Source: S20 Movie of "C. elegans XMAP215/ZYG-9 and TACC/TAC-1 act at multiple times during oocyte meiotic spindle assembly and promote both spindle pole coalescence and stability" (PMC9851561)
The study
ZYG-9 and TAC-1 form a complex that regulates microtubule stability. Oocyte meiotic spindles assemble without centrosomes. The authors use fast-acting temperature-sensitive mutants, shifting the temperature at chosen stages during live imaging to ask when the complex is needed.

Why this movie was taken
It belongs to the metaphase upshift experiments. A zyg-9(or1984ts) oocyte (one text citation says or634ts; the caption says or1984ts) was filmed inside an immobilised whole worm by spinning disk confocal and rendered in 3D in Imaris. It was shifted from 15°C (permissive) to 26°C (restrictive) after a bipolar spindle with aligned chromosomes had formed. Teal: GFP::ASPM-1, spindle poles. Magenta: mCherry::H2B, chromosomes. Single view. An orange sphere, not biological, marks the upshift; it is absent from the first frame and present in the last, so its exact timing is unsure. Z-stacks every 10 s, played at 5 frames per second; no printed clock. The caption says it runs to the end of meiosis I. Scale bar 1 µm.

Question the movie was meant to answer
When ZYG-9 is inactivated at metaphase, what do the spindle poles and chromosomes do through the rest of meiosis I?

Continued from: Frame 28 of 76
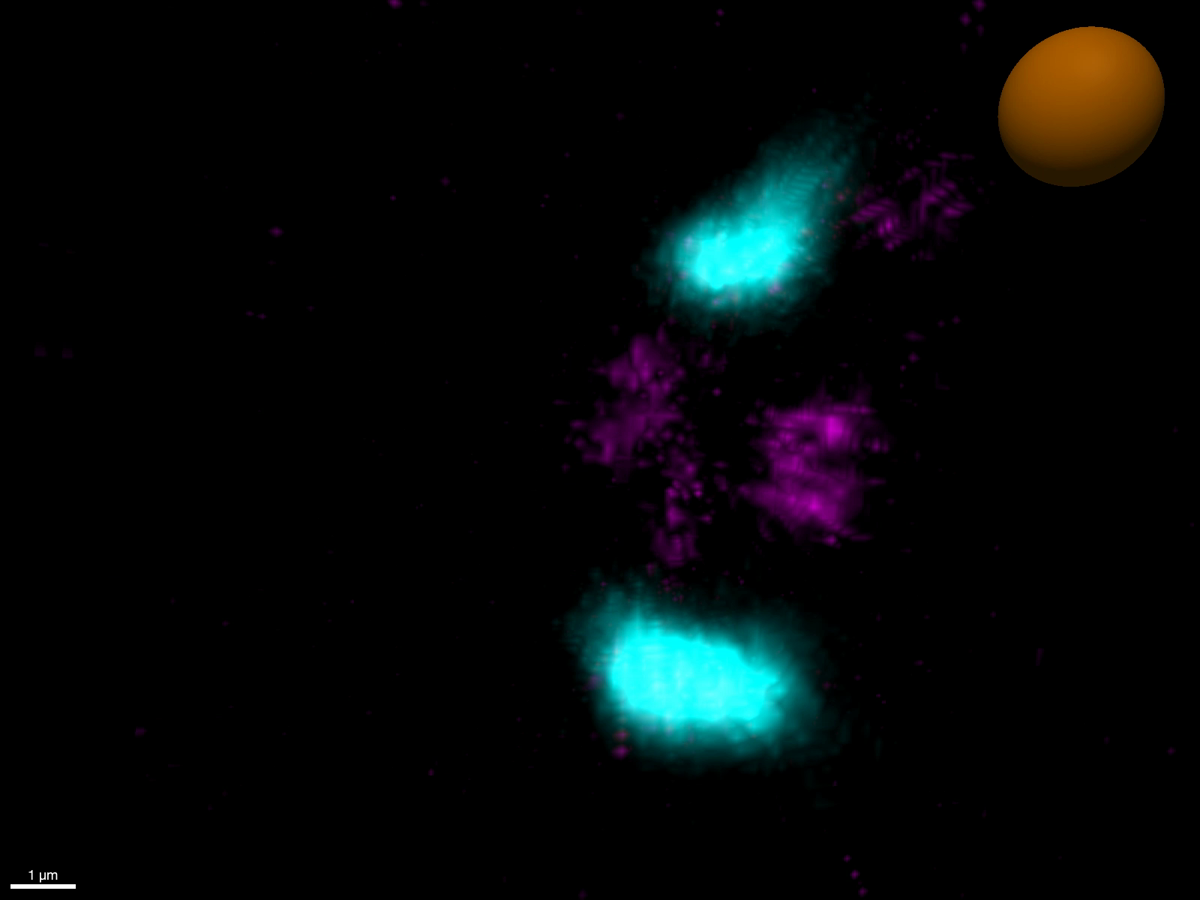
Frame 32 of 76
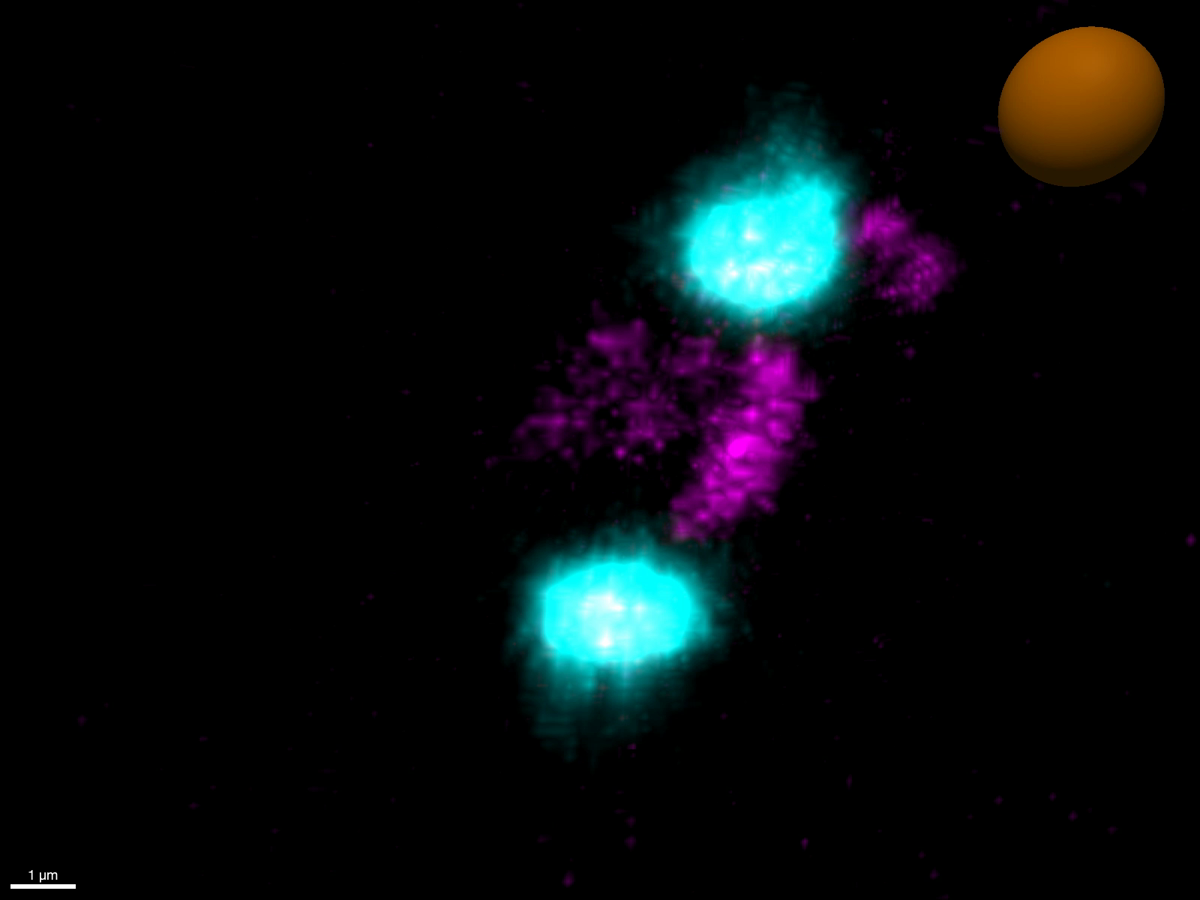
The spindle now looks genuinely shorter, though it is still bipolar and homologs have not clearly separated. Over these 40 s ASPM-1 pole spacing alternates between about 5.9 and 7.1 µm, staying below the earlier 8–9.8 µm range. This persistence fits the shortening that normally precedes anaphase. Losing ZYG-9 could add to it, because acute ZYG-9 depletion also shortens oocyte spindles, by about 1.5 µm (PMC9757581), and sustained tilt remains possible. The pole opposite the stray bivalent elongates and rounds up again as the spacing rises and falls, which suggests rocking, so its earlier flattening is weak evidence for loosened minus ends.

The chromosomes rearrange between the closer poles. The two columns come into contact, and the stronger one becomes a rod about 3 µm long, nearly parallel to the spindle axis and almost spanning the gap between the poles. It could be several bivalents overlapping or homologs under tension; no break crosses it. The fainter group sits nearer the stray's pole, so alignment has not recovered. The two-lobed stray stays on that pole's flank, probably still tethered.

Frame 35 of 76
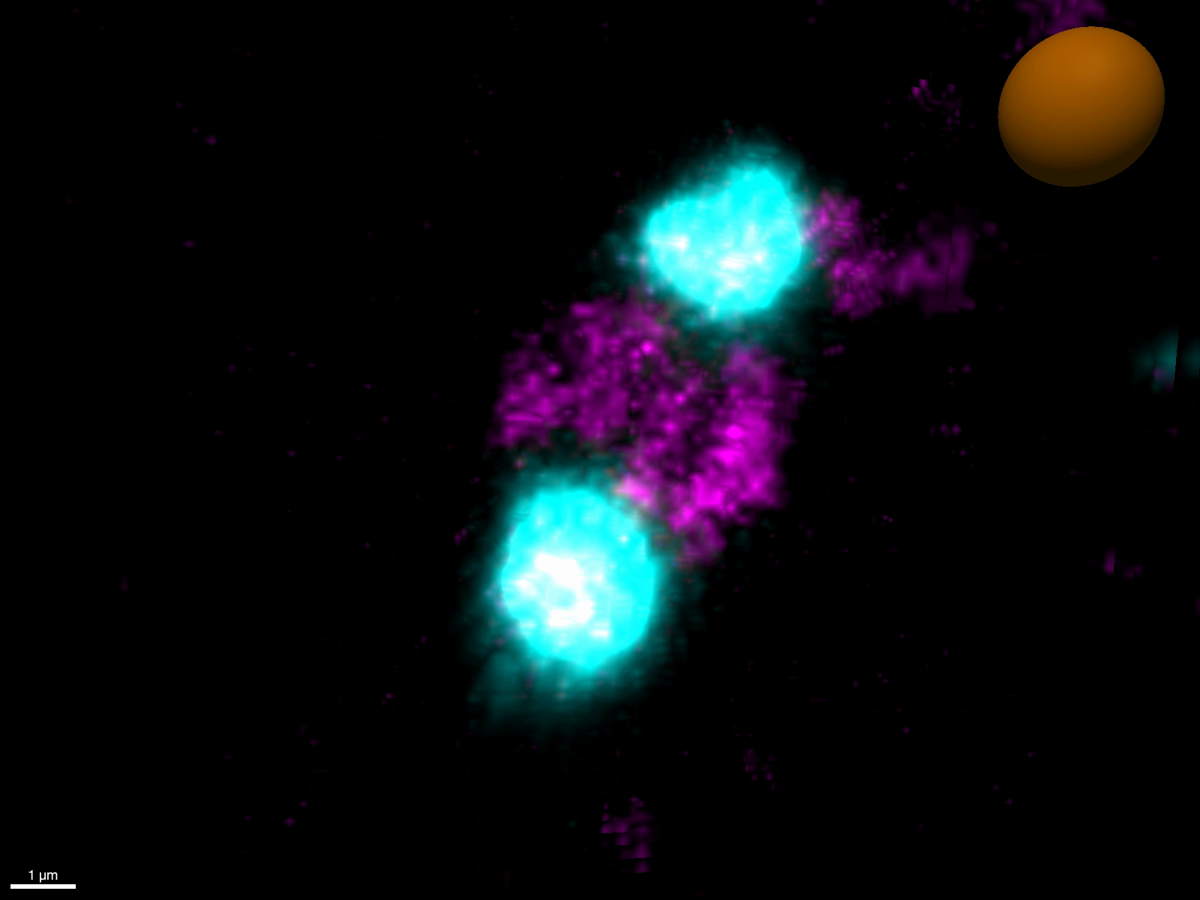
The spindle stays short and bipolar over these 30 s, and its chromosomes become crowded between the poles without dividing into two sets. ASPM-1 pole spacing dips from about 6.1 to 5.5 µm and is 5.7 µm at the end, extending the shortened state. That adds to the case for pre-anaphase shortening, though sustained tilt could still contribute. The pole opposite the stray becomes rounder and larger toward the plate, but remains coherent, so there is still no sign of lost minus-end focusing.

The fainter H2B group fills out and the rod broadens, until they form one skewed mass reaching close to both poles. This could be real compaction by a shorter spindle, or a view that now overlaps the bivalents. The rod therefore gives little support for homologs under tension.

The two-lobed stray remains on its pole's flank, so shortening has not recaptured it. Extra H2B appears just beyond it at the end, but similar patches come and go farther out, so it cannot be counted as separating homologs.

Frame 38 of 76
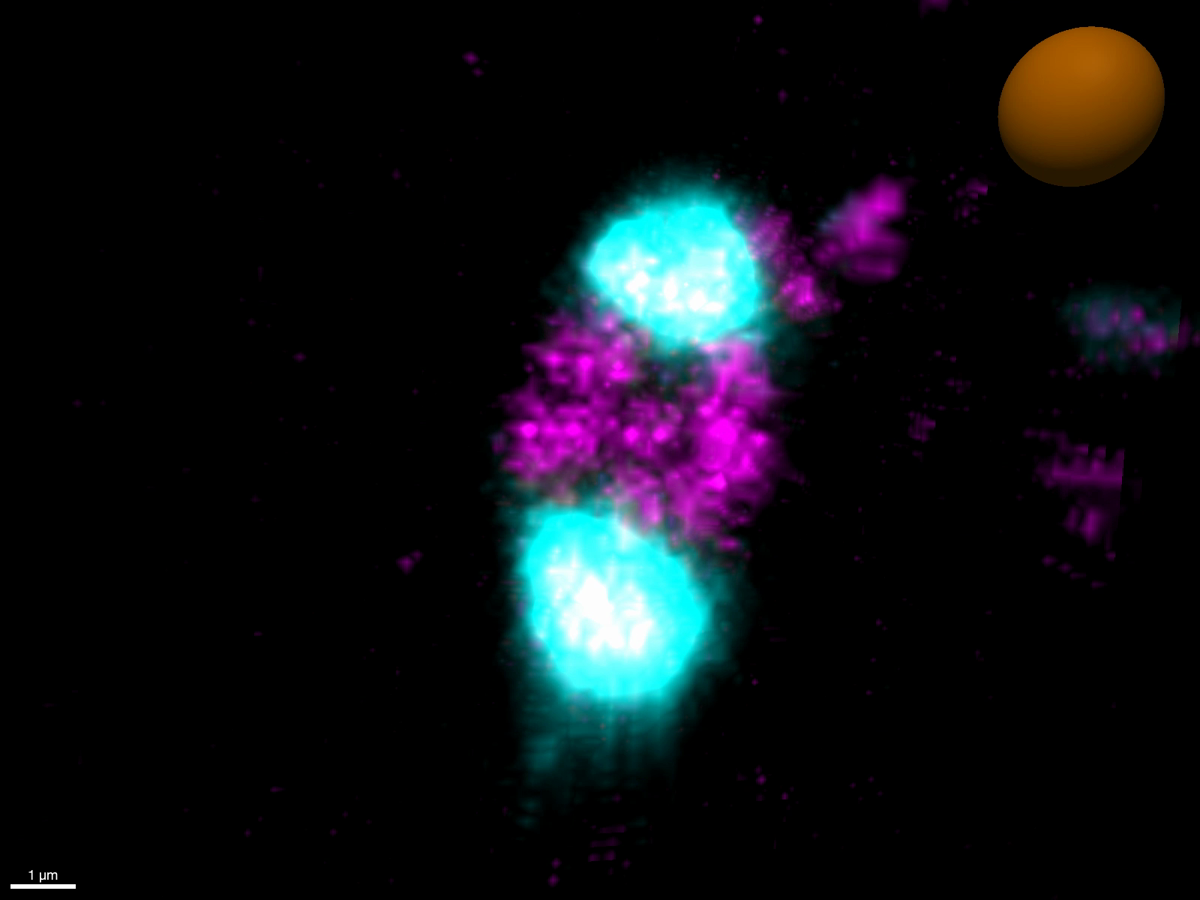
The spindle has shortened a little more and remains bipolar, with no homolog separation about 6 min after the upshift. ASPM-1 pole spacing goes from 5.7 to about 5.1–5.2 µm, the lowest so far. The axis also turns by roughly 13°, so tilt may contribute, but spacing has now stayed below 7.5 µm for over a minute. This fits the pre-anaphase shortening known from normal oocytes, suggesting meiotic progression continues despite misalignment. Both poles stay coherent, so minus ends remain focused.

The chromosomes lose their skew and form a broader mass filling the space between the poles. Its H2B-poor notch faces the stray's pole, while no gap crosses the middle as anaphase would require. Crowding could reflect the short spindle, but overlap hides individual bivalents, so realignment is not shown.

The stray fades and reappears on its pole's flank, probably still tethered. The H2B beyond it disappears, returns farther out, then lies closer, too inconsistently to identify as a second escaped bivalent.

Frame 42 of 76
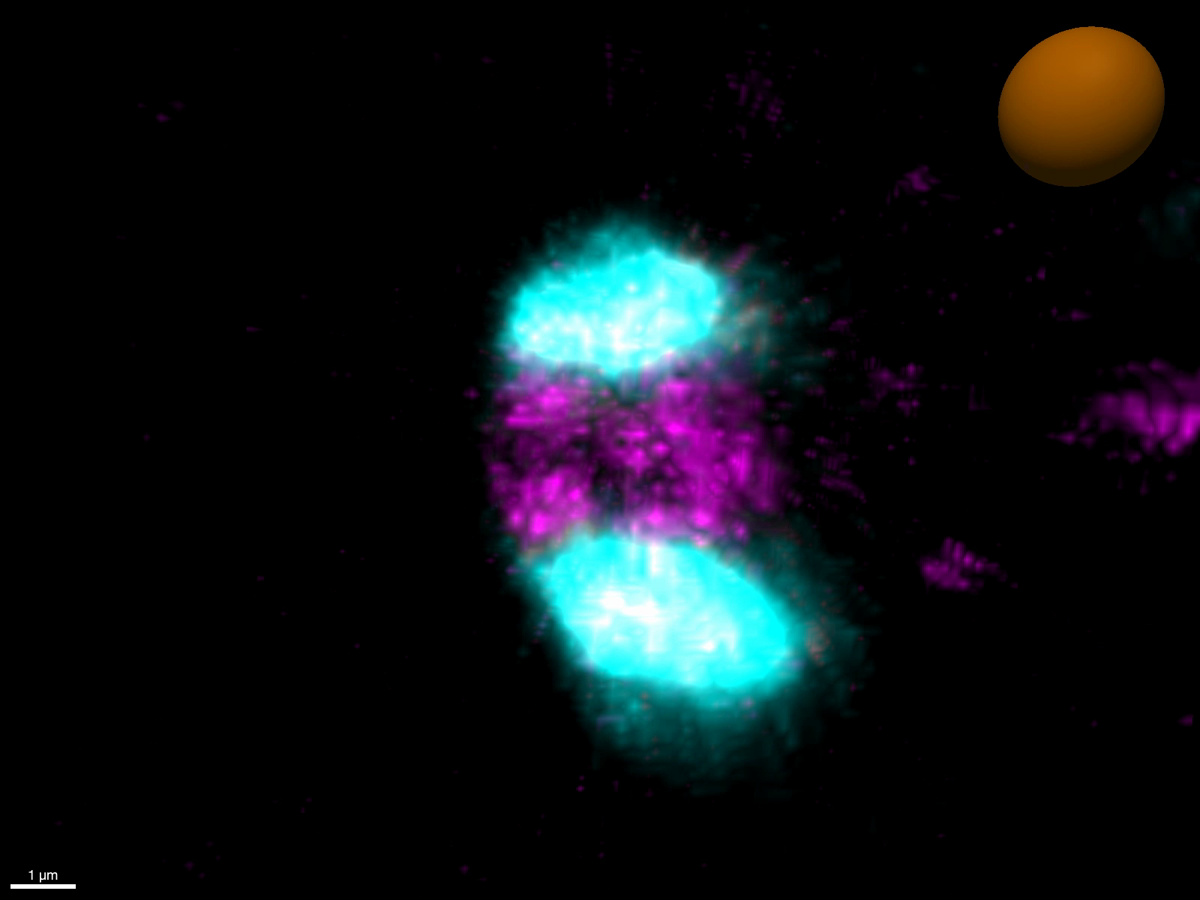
The spindle is still bipolar and has become slightly more compact, with no clear homolog separation almost 7 min after the upshift. ASPM-1 pole spacing eases from about 5.2 to 4.7–4.8 µm and stays there for the last three time points, while the axis rocks back and forth by up to about 20°. Spacing that holds steady through this rocking makes real shortening more convincing. The poles switch between rounder and transversely flattened, slanted forms as the axis swings, so view probably explains much of the change; both remain coherent.

The chromosomes form a squarer block wedged between the poles, shallower along the axis but about as wide. In one flank, H2B is brighter near each pole and dimmer between. This could be homologs starting to part, but the other flank is continuous and no gap crosses the mass.

The stray's H2B is visible beside its pole in some orientations and nearly lost in others, including now, so its fading does not show recapture.

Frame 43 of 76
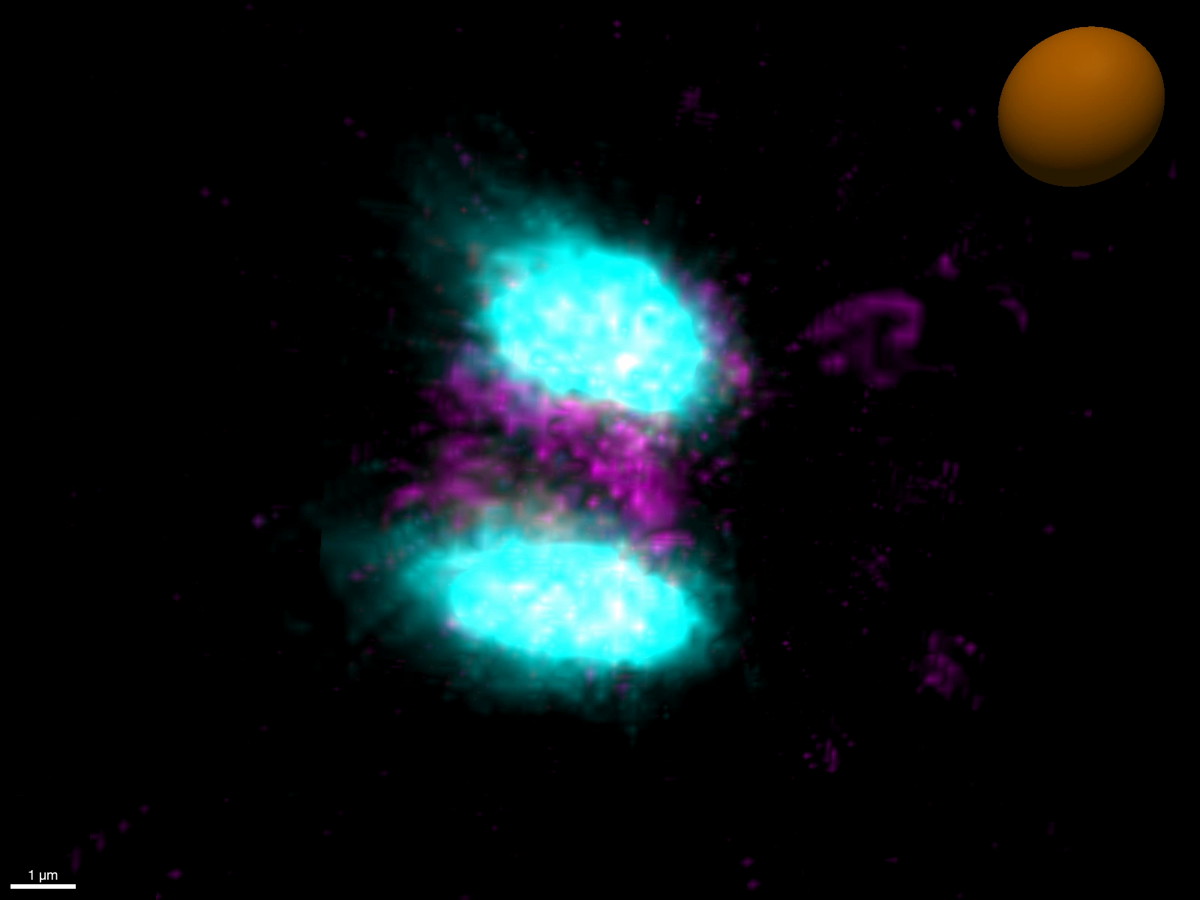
Homologs may be starting to part in one flank of the spindle, about 7 min after the upshift, but the oocyte has not yet formed two separate chromosome sets. The flank where H2B was bright near each pole and dimmer between now shows a dark cleft crossing the axis, with H2B on either side. The cleft does not reach the other flank, where a slanting band of H2B still runs from near one pole almost to the other. That could be uneven or lagging separation, as misaligned bivalents might produce, or a tilt that exposes a space between bivalents. The axis has swung about 15° and H2B has dimmed, so the cleft must persist and widen to count as anaphase.

ASPM-1 pole spacing falls from about 4.7 to 4.3 µm, the lowest so far, although tilt may contribute. Both poles stay coherent, with minus ends still gathered. A strip of H2B on one pole's outer flank may be the stray bivalent coming back into view.

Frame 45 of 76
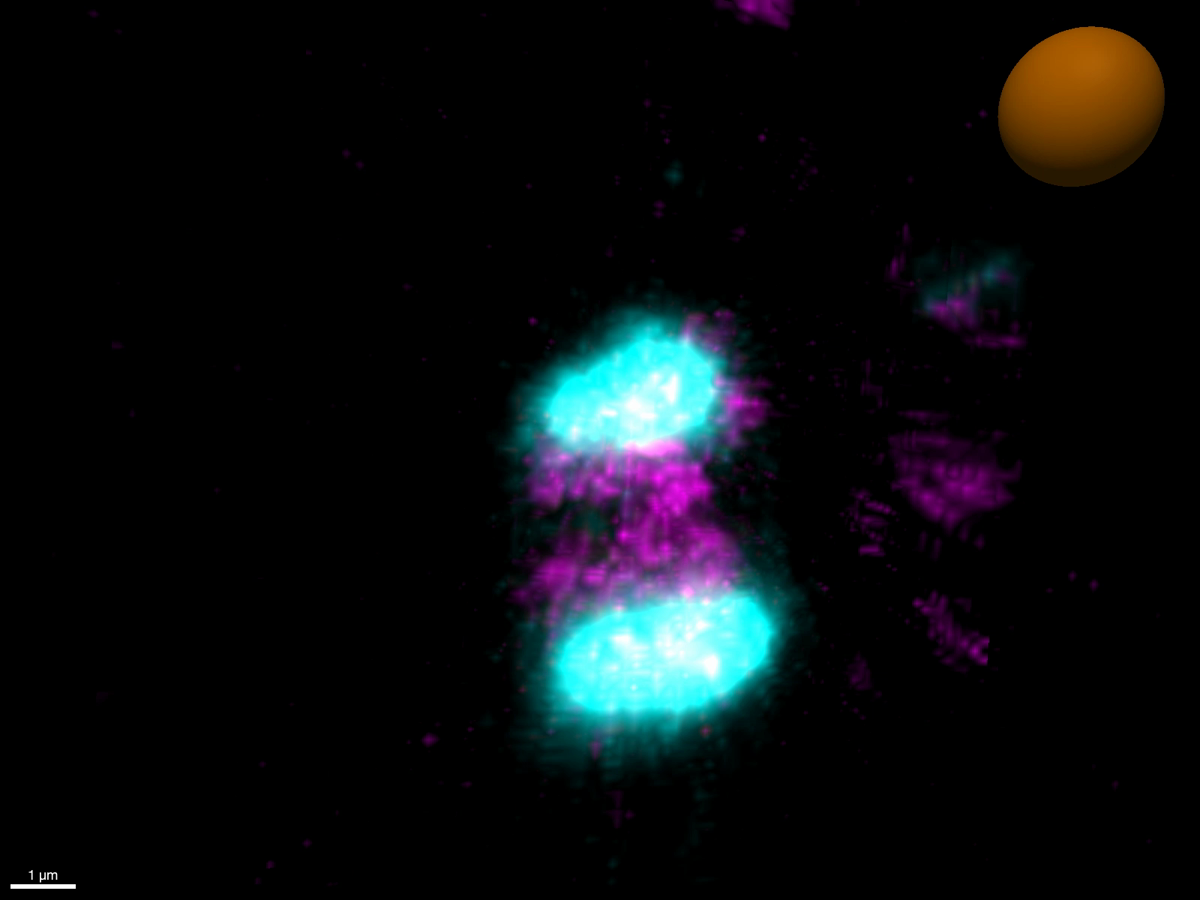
Homolog separation now looks likely to have begun, about 7 min after the upshift, although the two chromosome sets are still joined. The cleft seen last time persists through both new time points despite a 12° swing of the axis, which weakens the idea that it was only an exposed gap between bivalents. H2B now forms two bands across the spindle, one facing each pole, and in the cleft flank their centres move from about 1.2 to 1.5 µm apart. A bridge of H2B, first bright and then thinner-looking and dimmer, still connects them off-centre. It could be bivalents parting late, or overlap in depth.

ASPM-1 pole spacing dips from 4.3 to 3.8 µm and returns to 4.1 µm, so chromosomes appear to part without spindle elongation. In other work, oocyte homologs also first approach poles within a shortened spindle. Both poles remain coherent. H2B stays on one pole's outer flank, consistent with the stray bivalent remaining outside the separating sets.

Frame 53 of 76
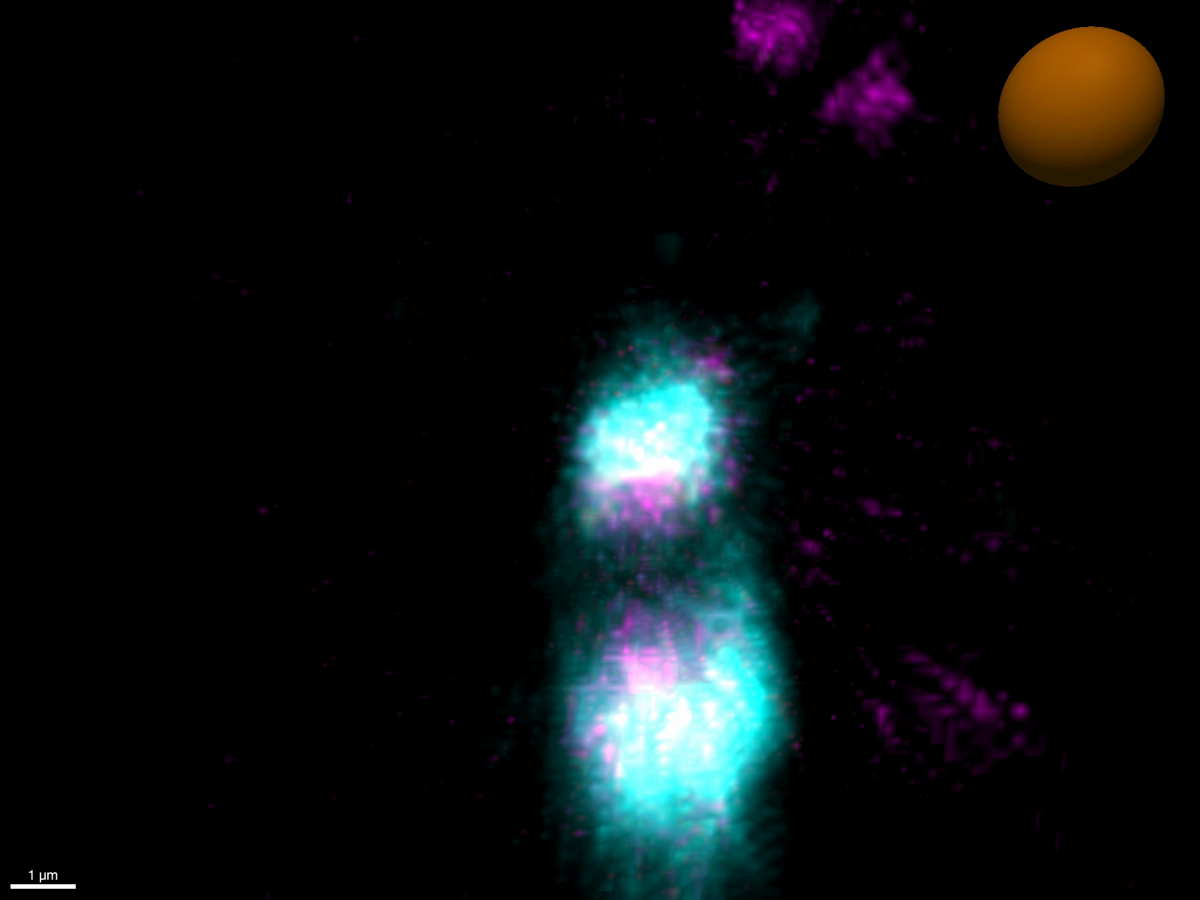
Homologs have now separated into two chromosome sets, so anaphase I proceeds despite the failed alignment. The H2B bridge is still strong 10 s into this interval, weakens by 20–30 s and is a faint thread at 50 s, after which the gap is nearly free of H2B. That favours late-parting bivalents over simple overlap. The sets move from under 2 µm to roughly 3–4 µm apart. This distance is uncertain because saturated ASPM-1 hides the poleward part of each set, and the same saturation means that H2B seeming to merge with the poles cannot be read as entry into them. ASPM-1 pole spacing rises slowly meanwhile, from about 3.8 to 4.1–4.5 µm. Chromosomes therefore mostly approach the poles first, while the poles themselves start to move apart slightly.

Faint ASPM-1 now spreads along the spindle's sides and between the sets, and the pole opposite the stray becomes larger and ragged. In other work, oocyte pole remnants also disassemble during anaphase (PMC5684144), so this need not reflect ZYG-9 loss; haze beyond that pole may be depth blur. A small H2B spot remains outside the other pole, probably part of the stray bivalent, still excluded from its set.

